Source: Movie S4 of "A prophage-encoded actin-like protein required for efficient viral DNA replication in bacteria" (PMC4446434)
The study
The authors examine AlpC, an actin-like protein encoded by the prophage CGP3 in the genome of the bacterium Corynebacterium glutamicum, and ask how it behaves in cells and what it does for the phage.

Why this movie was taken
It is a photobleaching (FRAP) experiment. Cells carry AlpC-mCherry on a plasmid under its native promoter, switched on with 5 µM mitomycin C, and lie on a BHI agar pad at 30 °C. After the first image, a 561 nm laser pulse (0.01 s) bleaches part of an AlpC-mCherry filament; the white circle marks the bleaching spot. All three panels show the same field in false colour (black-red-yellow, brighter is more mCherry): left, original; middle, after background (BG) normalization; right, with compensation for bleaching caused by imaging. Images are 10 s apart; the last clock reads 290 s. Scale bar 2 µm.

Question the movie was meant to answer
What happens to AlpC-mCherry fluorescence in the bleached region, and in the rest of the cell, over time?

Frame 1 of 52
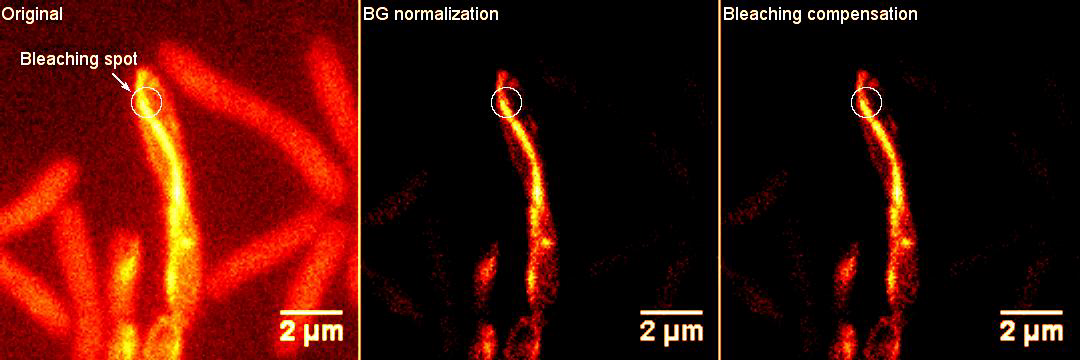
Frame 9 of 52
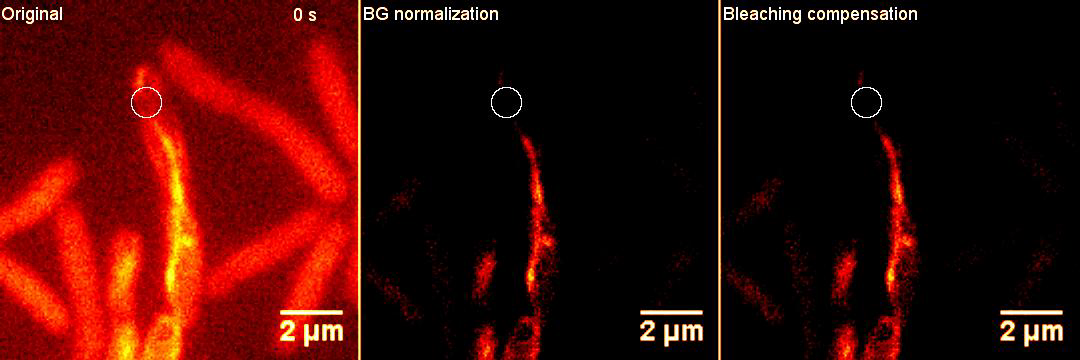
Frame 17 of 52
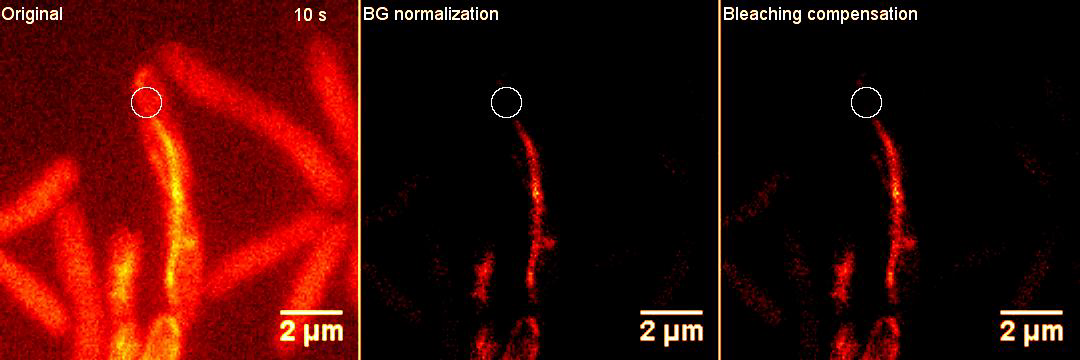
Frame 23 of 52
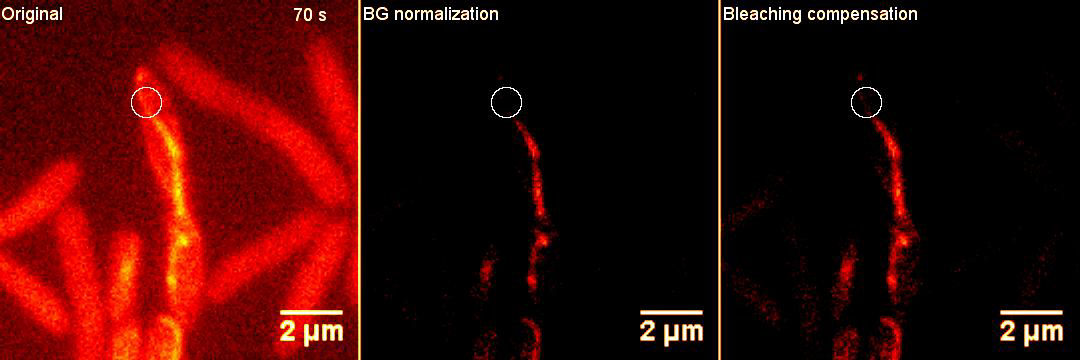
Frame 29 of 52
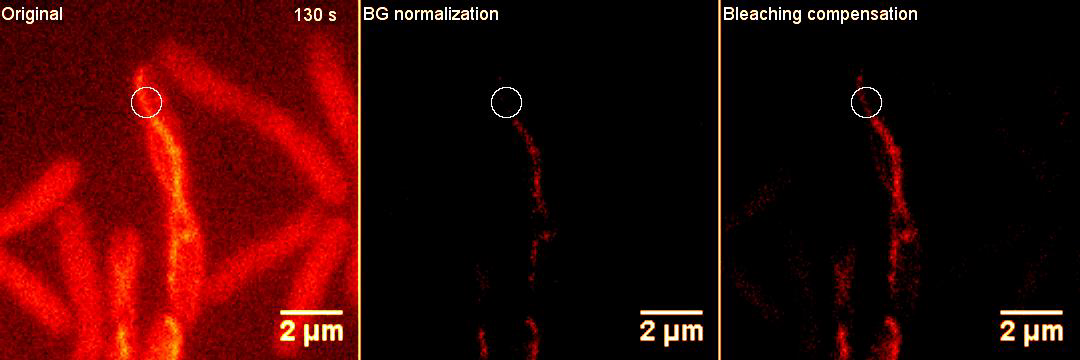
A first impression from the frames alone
A side spot keeps nearly the same position along the cell for 290 s while polymer around it rearranges. Seen: a bright spot lies beside the main filament before the pulse. It appears as a projection at 0-50 s, a kink at 60-110 s, the end of a veering strand at 150-170 s, a crosspiece at 180-210 s and a compact spot at 220-260 s, always at about the same distance along the cell. A passive fold should wander as strands slide. Inference: the spot could be a fixed attachment or crossing point, such as a membrane contact, a division site, or phage DNA bound through the adaptor AlpA, which is known to link AlpC to the prophage's alpS DNA. No DNA, AlpA or membrane label is present to choose between these.

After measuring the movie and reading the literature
A stationary AlpC spot where moving filaments meet
In one bacterium (1 of 1 followed closely), a small bright spot of the phage actin AlpC stays near one place for five minutes while strands of the same protein shift around it; what the spot is and what holds it there was not tested.

AlpC is a phage-encoded actin. In this FRAP movie a long AlpC-mCherry bundle runs along a curved, elongated Corynebacterium cell. The side spot lies in the lower half, about 4.6 µm from the bleach circle.

What could not be tested comes first: no DNA, AlpA, membrane or septum label, no alpA mutant and no second focal plane are available, so neither cause nor attachment can be decided. Everything below concerns one spot in one cell.

The observation holds. In 31 of 31 distinct images a compact signal above threshold sits at one place beside the main filament; six off-filament control places reach the threshold in 0-29% of images. In 30 of 31 it can be followed within a small window, scattering by 70-80 nm each way, with one slow excursion of about 0.2 µm at 100-180 s. Other cells drift mostly 1 px (33 nm) or less. Its brightness over local cytoplasm is not constant: 1.65 before, 1.92 at 60 s, 1.21 at 150 s, 1.74 at 290 s.

The polymer around it rearranges. A radial test finds arms mainly to the left at 30-60 s, only to the right or upper right at 130-160 s, on both sides at 170-190 s, and none at 260-270 s, when the spot remains. The left arms partly reflect the nearby main filament, so this shows rearrangement, not attachment.

Its stability is not unique. Two nodes on the main filament are at least as persistent (97% and 94% of images, against 90%), and in a small window the spot is no steadier than they are. With a wider window it is steadiest along the cell (81 nm against 115-192 nm) but least steady across it. The stated refuting condition is thus partly met.

I favour a persistent AlpC focus near which strands end or cross (about 55%). In movie S2, 5 of 34 tracked AlpC-CFP peaks are similarly fixed while 16 wander or switch, and the paper reports cells with foci and filaments. A passive crossing or vertical strand is the main rival (about 30%). A septum is unlikely, since the spot lies where the cell is wide, although one S2 cell has a midcell bar with paired foci. An AlpA/phage-DNA anchor fits the paper's co-localisation, but the one labelled AlpA focus, in S6, travels along its filament.

Fig 4A shows this cell without comment on the spot. As AlpC foci with filaments are already described there, only the near-fixed position of one such spot is left as new. The pictures of Figures S1 and S2 could not be opened.

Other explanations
1) Passive strand crossing, fold or vertical strand segment in projection, about 30%. For: overproduced AlpC makes many curved filaments in 3D; brightness varies as strands rearrange. Against: the spot persists through several arm patterns and with no detectable arm at 260-270 s. A strand running along the optical axis is not excluded.
2) AlpA/phage DNA as the holder, a subtype of the best reading, about 17% of all. For: AlpA foci meet AlpC filaments in 78% (n = 37) and 91% (n = 116) of cells; AlpC foci often co-localise with CGP3 foci (33%, n = 56); phage DNA is mostly at the membrane. Against: no label; in S6 (1 cell) the AlpA focus travels along the filament within 65 s.
3) Inert aggregate of overproduced fusion protein, a subtype of the best reading, about 20% of all. For: moderate overproduction; mutant AlpC forms static foci. Against: nothing decisive.
4) Division septum, about 8%. For: transverse bar at 180 s (left and right arms); 1 S2 cell has a stationary pair of foci joined by a midcell bar. Against: the spot lies where the cell is wide (42-44 px), about 1.1 µm from the narrow point (32 px, y202); the left strand runs past it in most images by eye.
5) Stage drift, display or spliced-frame artefact, <3%: checks.

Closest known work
Nearest: PMC4446434 (opened), same cell and protein: AlpC foci plus filaments, AlpA/DNA at filament tips, AlpA sliding along AlpC; what is left as new is only the near-fixed place of one AlpC spot over 290 s while strands rearrange, in one cell. PMC5539076 (opened, passages): AlpA/alpS control of AlpC polymerisation in vitro, and filaments proposed to slide on one another; no fixed focus in the passages read. PMC4911067 (opened, passages): pSK41 ParM-YFP bundles remodel over 5 min without a preferred place; foci in cells making ParM alone suggested as genesis points; no fixed node in the passages read. PMC4244570 (not opened, abstract opening only): one end of each PhuZ filament stably anchored near the pole; different protein, polar site.

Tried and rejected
Brightest-peak tracking jumps to neighbouring strands at 40-50 s and 140-180 s, hence window-limited tracks and a fixed-place test. Stage drift rejected. Constriction at the spot rejected. Unique stationarity rejected: lower node 97%, waist 94%, spot 90%. Attachment of strands not shown: the left arms overlap the main filament. Exchange cannot be read: the spot was outside the bleach circle and the left panel is not corrected for imaging bleach. Intensities come from summed display colours, so ratios are approximate.

